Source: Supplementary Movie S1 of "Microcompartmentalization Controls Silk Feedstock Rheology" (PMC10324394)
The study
The authors ask how silk fibroin protein is kept liquid before spinning, and how pH, protein concentration and shear affect the fluid and the protein's structure. Most of the work uses reconstituted silk fibroin in microfluidic droplets; this movie belongs to the part on native silk.

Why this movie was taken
It is part of the first look at native silk protein pulp. Mature Bombyx mori silkworms, just before spinning, were dissected; the silk gland was cleaned with doubly distilled water and cut at its posterior-middle section, where fibroin without sericin is said to be most concentrated. Single greyscale view in a round field; it looks like transmitted light, and no stain is stated for this movie. No labels, clock or scale bar; frame interval and magnification are not given.

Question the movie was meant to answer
What does the native silk protein liquid look like at the cut gland, and is it uniform or not?

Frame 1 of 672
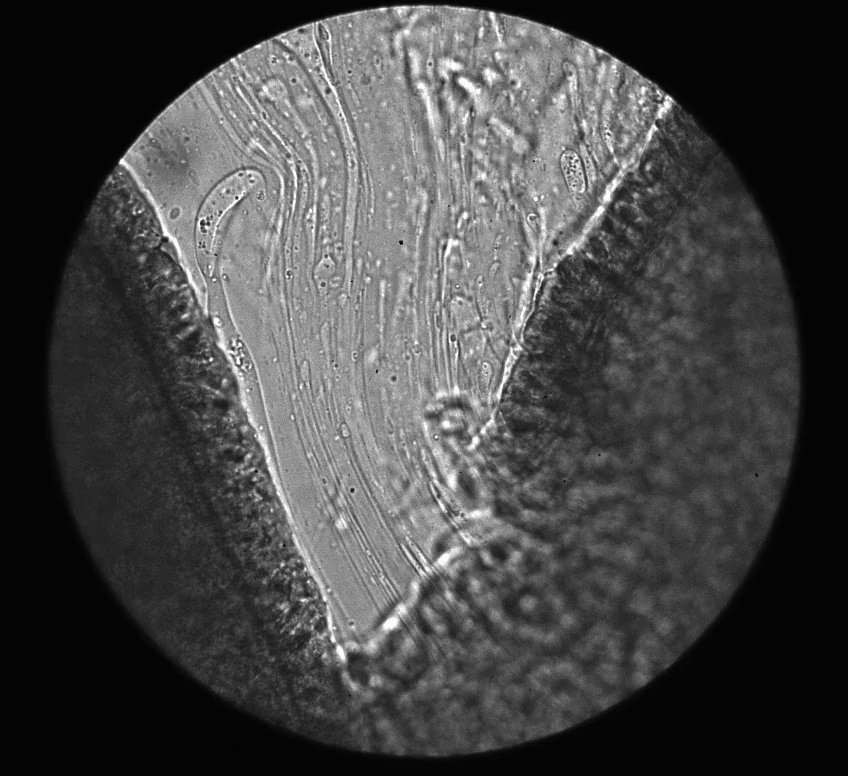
The silk gland of a mature silkworm is a tube of large secretory cells around a lumen. From other work, posterior cells secrete fibroin, which the middle region stores as a concentrated, viscous liquid and coats with sericin. Further forward, falling pH, changing ions, water loss and shear help turn it into β-sheet-rich fibre. Cutting at the posterior-middle junction opens this store, so the movie can test whether native fibroin is one uniform solution or a structured fluid.

At the cut, the pulp is already plainly non-uniform. Dense tissue, probably the gland wall, flanks a wedge of translucent material, and its finely striated margin may be secretory epithelium seen edge-on. Between these walls, a smooth matrix carries long, roughly parallel streaks that converge into the narrow end, along with small droplets and elongated, smooth-edged bodies, some packed with granules or smaller droplets. Because contrast here probably comes from refractive index, these bodies differ from the matrix in concentration or composition; they could be protein-rich or watery compartments, or cell debris released by cutting. Their stretching along the streaks suggests that shear has drawn out deformable material, although one still frame cannot show whether the pulp is flowing now, or which way. The streaks need not be solid fibres; they could be liquid layers.

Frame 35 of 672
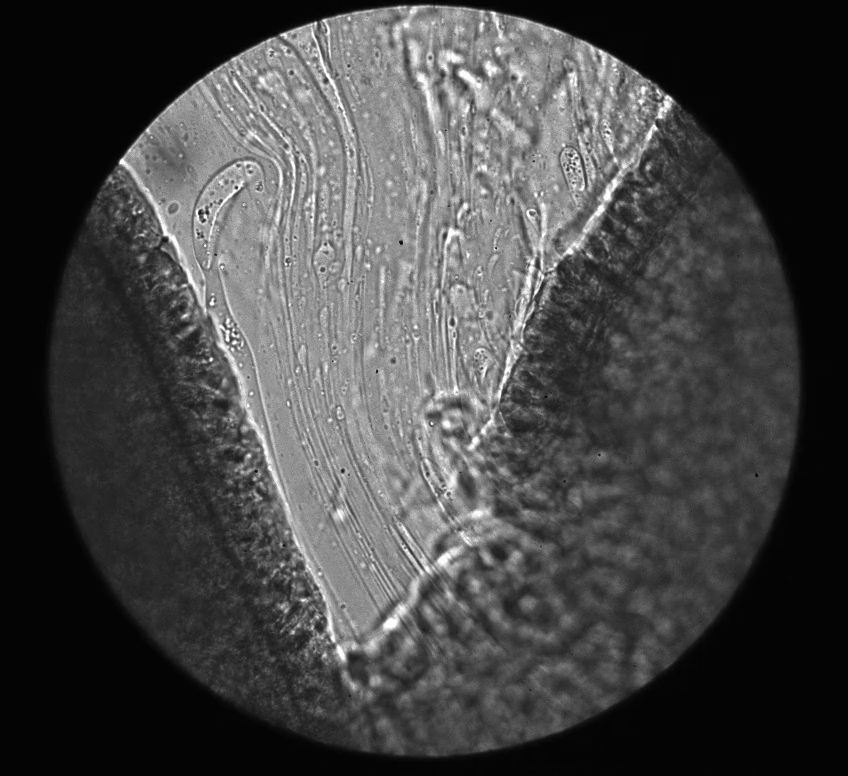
The pulp is flowing as a viscous liquid, creeping out of the narrow end between the tissue margins toward the wider opening, which settles the direction the first frame left open. Droplets in the central streaks and the granular cluster beside one wall all advance that way while the walls stay put, so this is the secretion moving and not the specimen drifting. The cluster moves about a fifth farther than streaks level with it, although a liquid that clings to a wall should be slowest there. The lane it travels in may be less viscous, or may slip along the wall.

Material moves less where the wedge widens, as expected when a liquid spreads into a broader space. That slowing may compress and bend the streaks and the hooked body there. Streaks and bodies largely keep their shapes and neighbours without visibly merging, so the differences in composition or concentration persist under gentle flow, probably because high viscosity suppresses mixing. The driving force is unseen: wall recoil, pressure from mounting or swelling in water could each contribute.

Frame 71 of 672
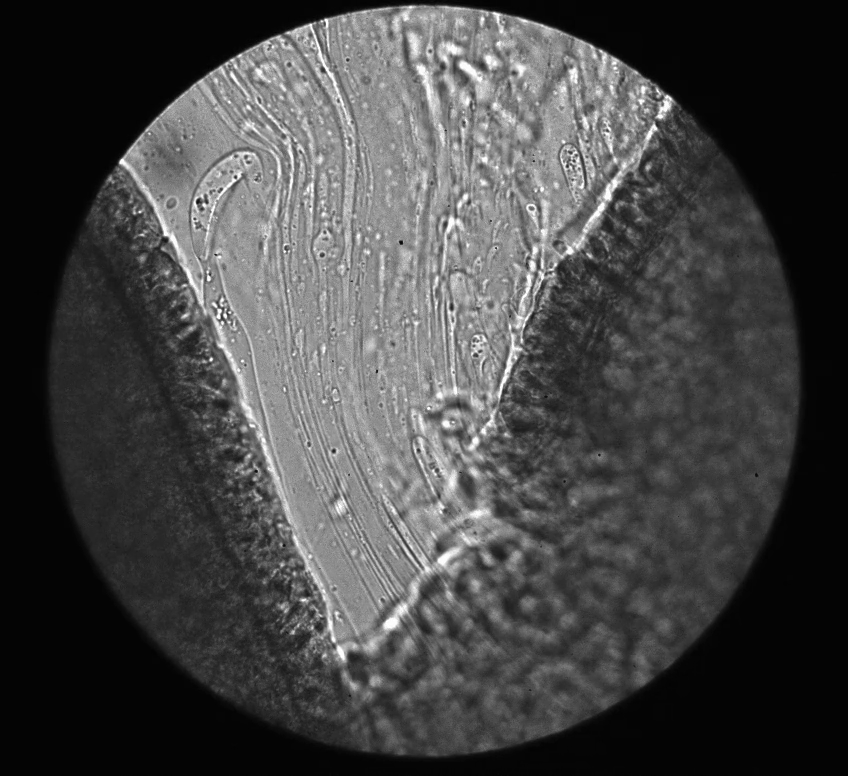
The pulp keeps creeping out of the narrow end at a steady pace, so a slow, sustained push is still driving viscous flow between stationary walls. Droplets near the narrow end travel farthest, mid-wedge bodies about two-thirds as far, the hooked body about half as far, and the granular oval near the wide end only slightly. This supports slowing as the liquid spreads.

The granular cluster beside one wall again moves farther than the streaks level with it. The clear lane it travels in may be less viscous, perhaps more dilute, or may slip along the wall. Unequal speeds between lanes would shear the pulp and could help maintain the streaks.

A granule-filled elongated body slides out from beside the blurred tissue tip at the constriction and is now sharply outlined, so new compartments are already arriving, though refocusing could contribute. The cluster's granules shift relative to one another but remain distinct, and the larger bodies do not visibly merge or dissolve. Native fibroin pulp therefore remains a heterogeneous, flowing liquid here, with no visible sign of solidifying into fibre.

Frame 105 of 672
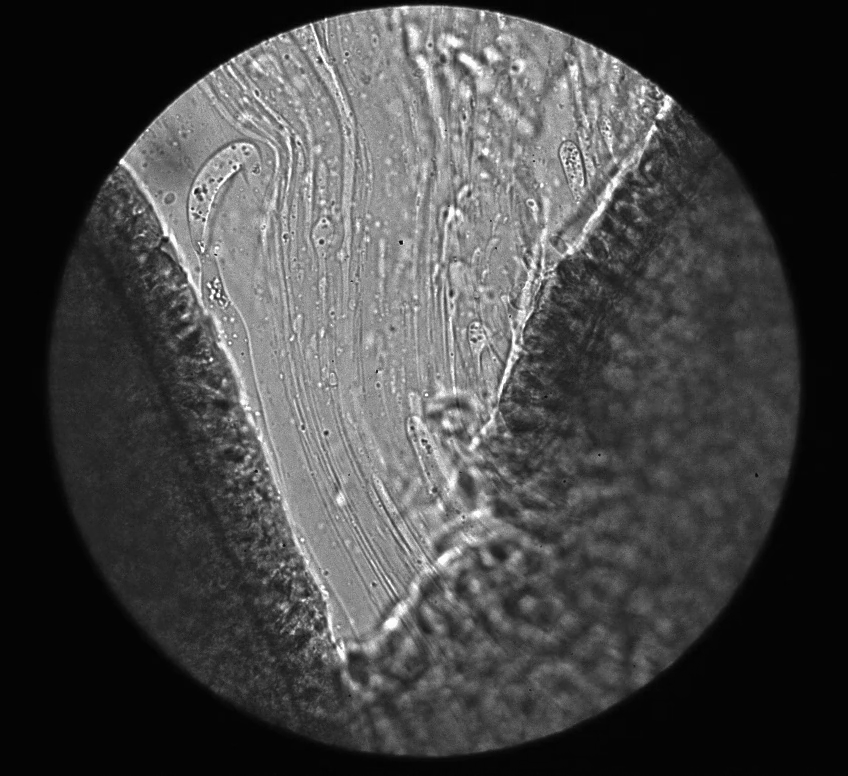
The pulp is still being pushed out at a slow, sustained creep, and the lag between its parts now shows the flow decelerating. The granular cluster advances about twice as far as the hooked body ahead of it, so the gap between them narrows, and the cluster itself looks more compact. Both fit a viscous liquid squeezed along its path as it spreads. The streaks beside the hooked body stay bent, consistent with the same compression.

A bright particle within the streaks near the narrow end moves less than droplets close by. It probably lies at another depth, nearer a glass surface where liquid is held back, so shear may act through the thickness as well as between lanes.

The small granular body near the opposite wall now trails a clearer, narrow tail, suggesting a soft body drawn out by shear, though focus may contribute. I see no merging, dissolving or hardening: the compartments deform but persist.

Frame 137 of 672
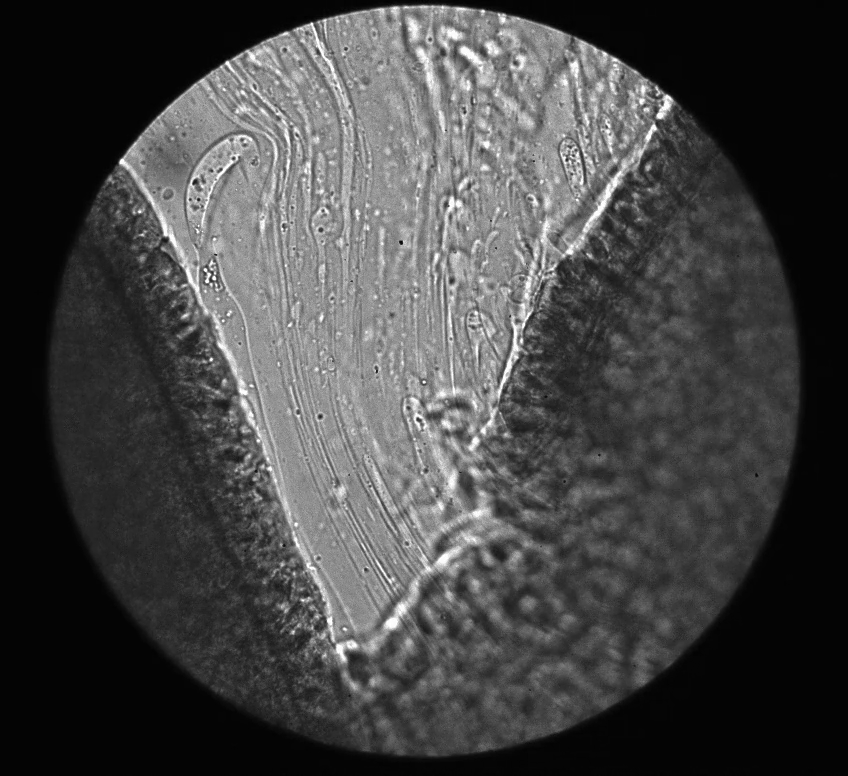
The pulp is still creeping outward with no visible pause. Droplets and the elongated body near the narrow end advance most, the mid-wedge droplet-bearing body less, and the hooked body and the oval by the far wall least. This gradient fits a nearly incompressible liquid spreading sideways, so material shortens along its path without necessarily becoming denser.

The granular cluster has almost caught up with the hooked body's tail. Its outline is now narrower and pointed ahead as it enters the tight lane beside the wall, so the compaction I described earlier may be giving way to stretching as the lane squeezes it. Its granules remain countable, suggesting a loose aggregate held in viscous liquid or a soft envelope, though focus could affect its outline.

I see no fusion between cluster and tail, and the bent streaks beside the hooked body persist. Even closely packed compartments stay separate, but this does not show whether membranes, interfacial tension or slow mixing keeps them apart.

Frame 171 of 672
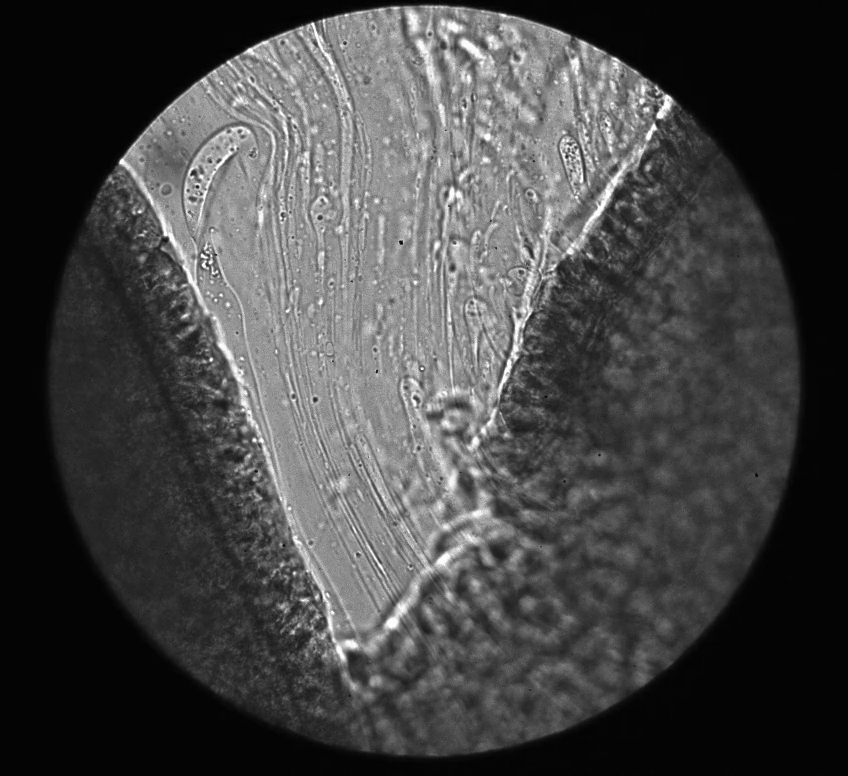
The pulp keeps creeping outward without pausing. Droplets in the streaks still lead and the hooked body and far-wall oval still lag, so neither the drive nor the liquid's resistance has changed much. That argues against rapid gelling of the pulp in this region.

The granular cluster is now longer and narrower, and its granules have rearranged. Its foremost granules lie beside the tip of the hooked body's tail, on the side away from the wall, so it appears to be sliding past the tail rather than pushing it ahead. This supports stretching over compaction. Granules that can change neighbours fit a loose aggregate or a very soft envelope better than a rigid body. Probably a thin layer of liquid between cluster and tail takes up the shear, though they could lie at different depths. They do not visibly fuse, and the streaks remain distinct.

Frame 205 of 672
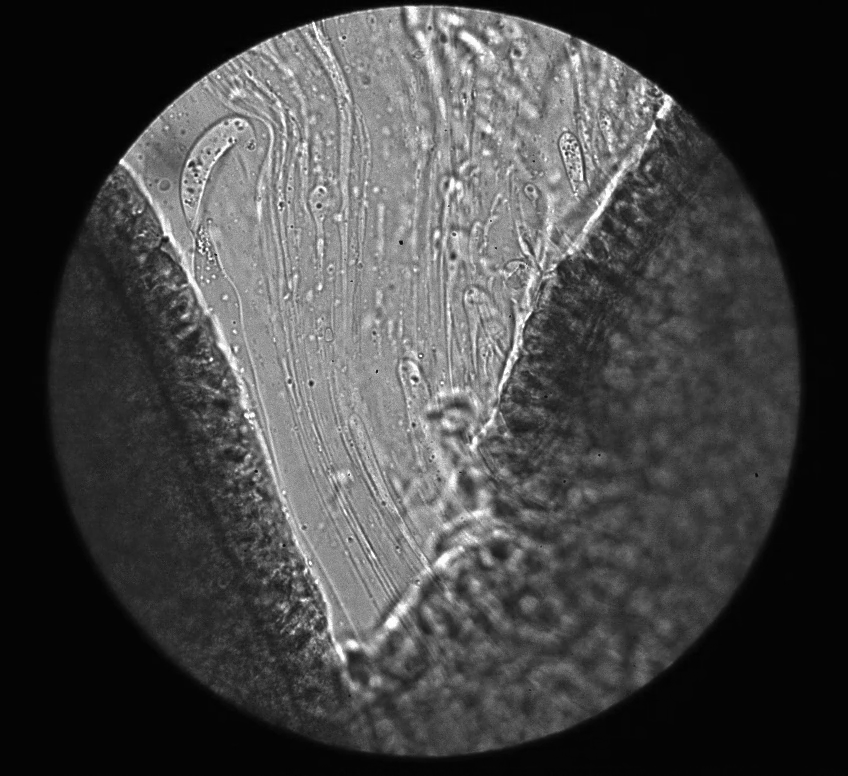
The pulp is still creeping outward at about the same pace, with the same gradient: droplets in the streaks and the body at the constriction lead, the mid-wedge body moves roughly half to two-thirds as far, and the far-wall oval barely moves. The drive has therefore not run down, and nothing suggests local gelling.

The granular cluster has drawn out further alongside the hooked body's tail, its front granules beside the tail on the side away from the wall. This supports sliding past and shear stretching of a loose aggregate, with no visible fusion.

Deeper in the wedge, a long body among the streaks now shows a clearer rounded leading end and a trailing tail, suggesting that some streaks are drawn-out compartments, though refocusing could contribute. Near the opposite wall, a droplet-bearing body looks more folded as it nears slower material, probably buckling under compression along the flow. Soft, deformable bodies would behave this way; solid fibres would be less likely to.

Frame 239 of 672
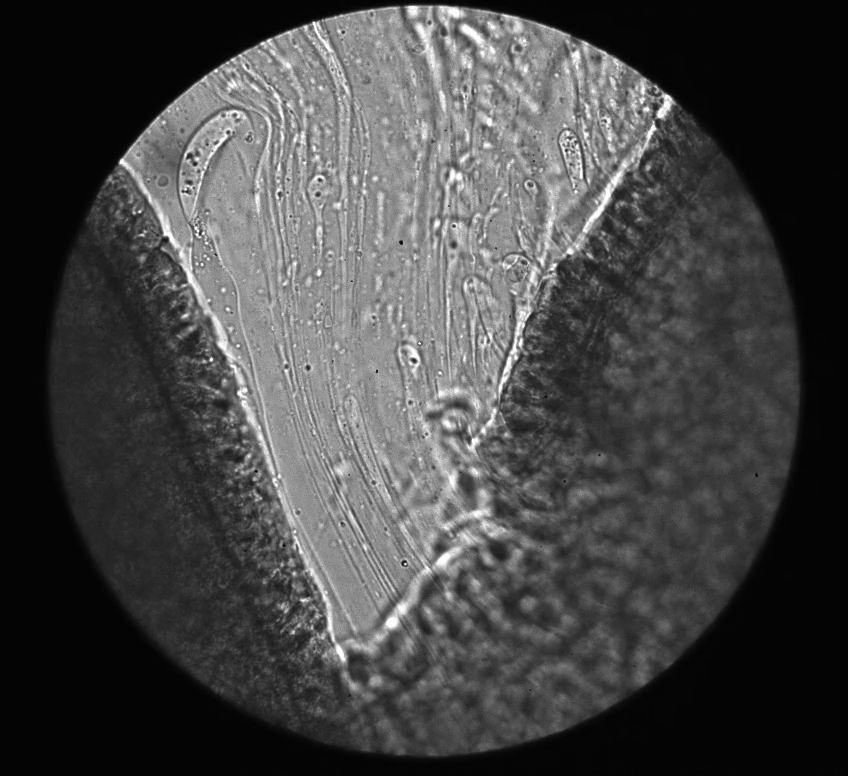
The pulp is still being fed from behind the constriction. A dark-rimmed droplet slips out from under the tissue edge there and advances with the streaks, so the slow push extends into material hidden by the tissue. Droplets near the narrow end again travel farthest, mid-wedge bodies roughly half to three-quarters as far and the far-wall oval least, with no sign of local gelling.

The granular cluster's front is now narrower and lies against, or over, the hooked body's tail, with looser granules strung out behind. This fits a loose aggregate being drawn through the tight lane, but the close overlap makes its passage beyond the tail less certain than I suggested. The granules remain distinct and no fusion is visible.

Among the streaks, a rounded body carrying two droplets keeps a thin, beaded tail. It is probably a soft compartment stretched by shear; the tail shows no clear break-up, perhaps because the surrounding fluid is viscous or interfacial tension is low.

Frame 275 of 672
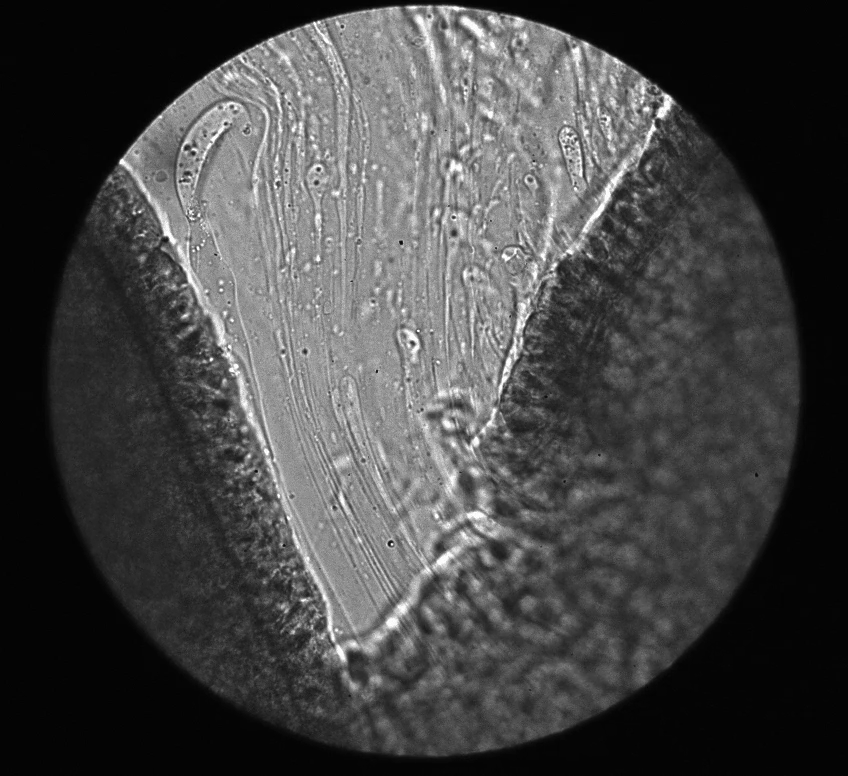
The pulp is still creeping outward at much the same pace, so the slow drive persists and the liquid here has not visibly gelled. The dark-rimmed droplet that emerged from the constriction advances farthest and the mid-wedge body about two-thirds as far. The two-droplet body deeper in the streaks moves about half as far, and the far-wall oval barely moves. This gradient again fits viscous liquid slowing as it spreads.

The granular cluster moves about one and a half times as far as the hooked body and now overlaps its narrow rear end. Its front looks like a small, rounded knot, with looser granules strung out behind. It has not slowed on contact, so it is probably passing at another depth or sliding along a soft boundary, not being blocked. The granules remain distinct, and neither fusion nor wetting is evident.

Among the streaks nearer the constriction, a pale body with a rounded front has come up with a smaller lobe at its side, another compartment delivered with its shape already formed. The two-droplet body keeps its beaded tail without clear break-up, so the pulp stays structured while it flows.

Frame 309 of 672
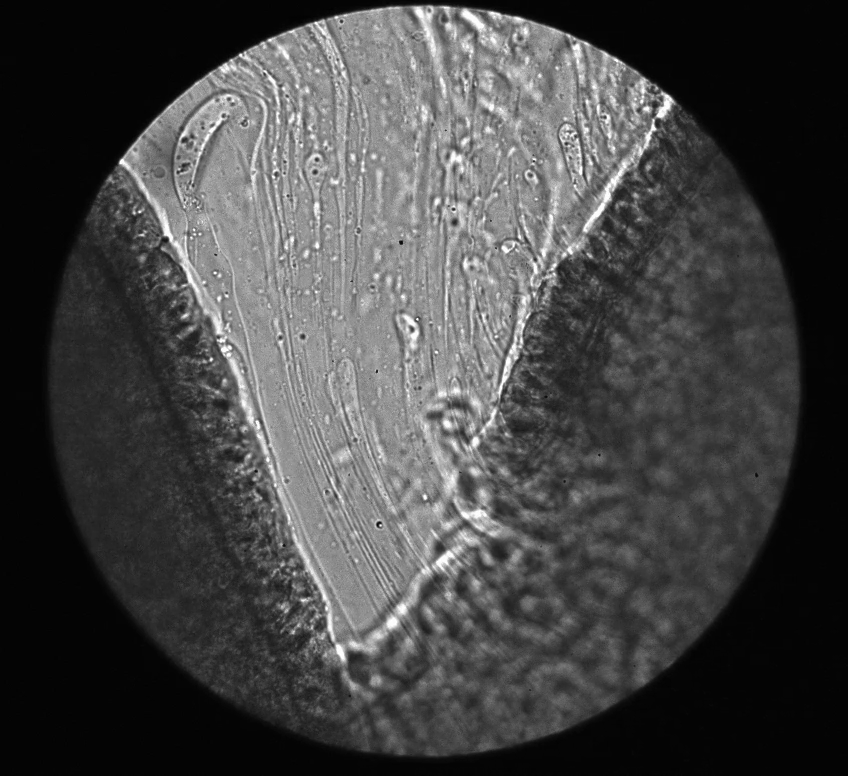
The pulp is still creeping outward, so the slow push persists and the liquid in this region has not visibly gelled. The dark-rimmed droplet again travels farthest, mid-wedge bodies about two-thirds as far, the two-droplet body just under half, and the far-wall oval scarcely at all.

A few bright granules in the lane along the wall, behind the granular cluster, advance about four-fifths as far as that droplet and farther than streaks level with them. A liquid that stuck firmly to the wall should hold them back, so the pulp there probably slips or shears on a thin, less viscous layer. Water or dilute sericin are possible lubricants, but neither is identified here.

The granular cluster still moves about 1.4 times as far as the hooked body, its granules distinct and its front now overlapping the body's rear end. It has slowed a little, about as much as streaks do where the wedge widens, so contact need not be holding it back. The folded body near the opposite wall looks more compact, which could be further buckling or a change in focus. The two-droplet body keeps its stretched tail.

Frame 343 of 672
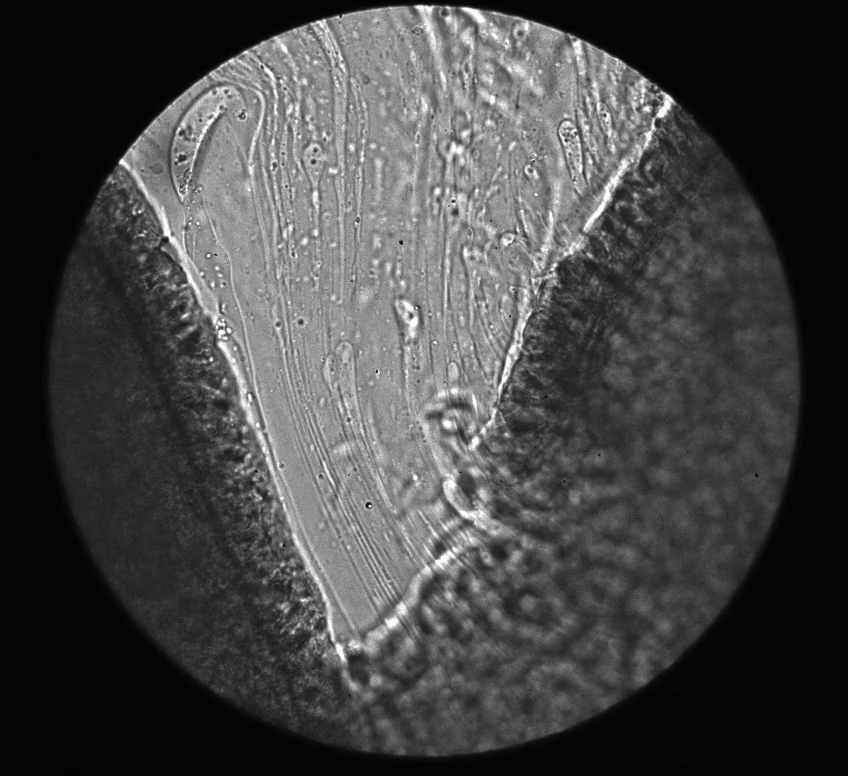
The pulp is still creeping outward without a pause, pushed steadily from behind the constriction and slowing as it spreads. The dark-rimmed droplet again leads, the mid-wedge body moves about two-thirds as far, the two-droplet body less than half, and the far-wall oval barely moves.

The lane along the wall is changing. A clear, smooth-edged layer is thickening against the tissue, and the wall-side granules are bunched at its rear end, where the open lane narrows. The granules still keep pace with the mid-wedge body, but the clear layer hardly moves, as expected for liquid held back by a wall. The fast material may therefore lie between slow fluid on the wall and the streaked pulp, not directly on the tissue. Focus may add to how tightly the granules look packed.

Farther along, the front granules of the older cluster now lie within the outline of the hooked body's rear end. They still outrun the body's own granules by about a quarter, so they are not stopped by it. Overlap in depth makes individual granules hard to assign, and I see no clear fusion. The two-droplet body keeps its beaded tail, so these compartments persist without visible mixing or gelling.

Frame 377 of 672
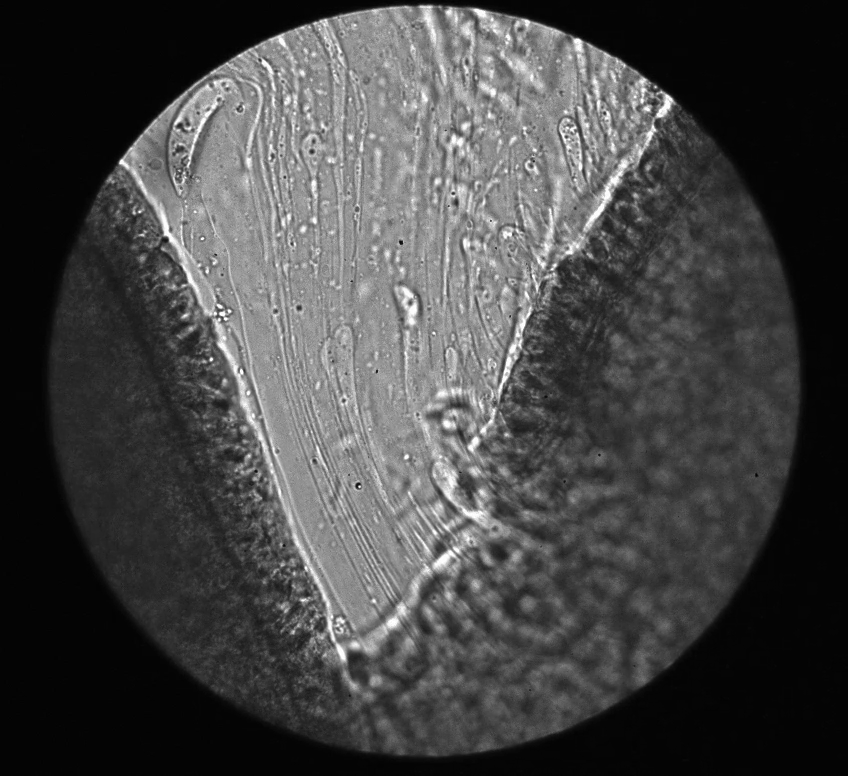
The pulp keeps creeping outward, and the hidden lumen is now feeding new structured material into view. A compact granular cluster appears at the narrow end, in the same wall-side lane as the earlier ones, and a large smooth-edged body slides partly free of the tissue tip opposite. Granular clusters therefore recur along this wall. They are probably cell debris or secretory material shed nearby, though their contents cannot be identified here.

The older wall-side granules again outrun the mid-wedge body, and their bunch has opened into a looser group as it moves off the wall around the rear of the clear layer. That layer is now about three times as thick at this level as it was a hundred frames ago, so slow fluid is building up on the wall and steering faster material around it. The granules' reversible packing fits a weakly held aggregate rather than a solidifying clump.

The older cluster has crept farther over the hooked body's rear end, and its granules now seem to lie within its outline. Overlap in depth is likelier than uptake, since I see no membrane opening or fusion. The droplets' speed gradient persists, with no visible local gelling.

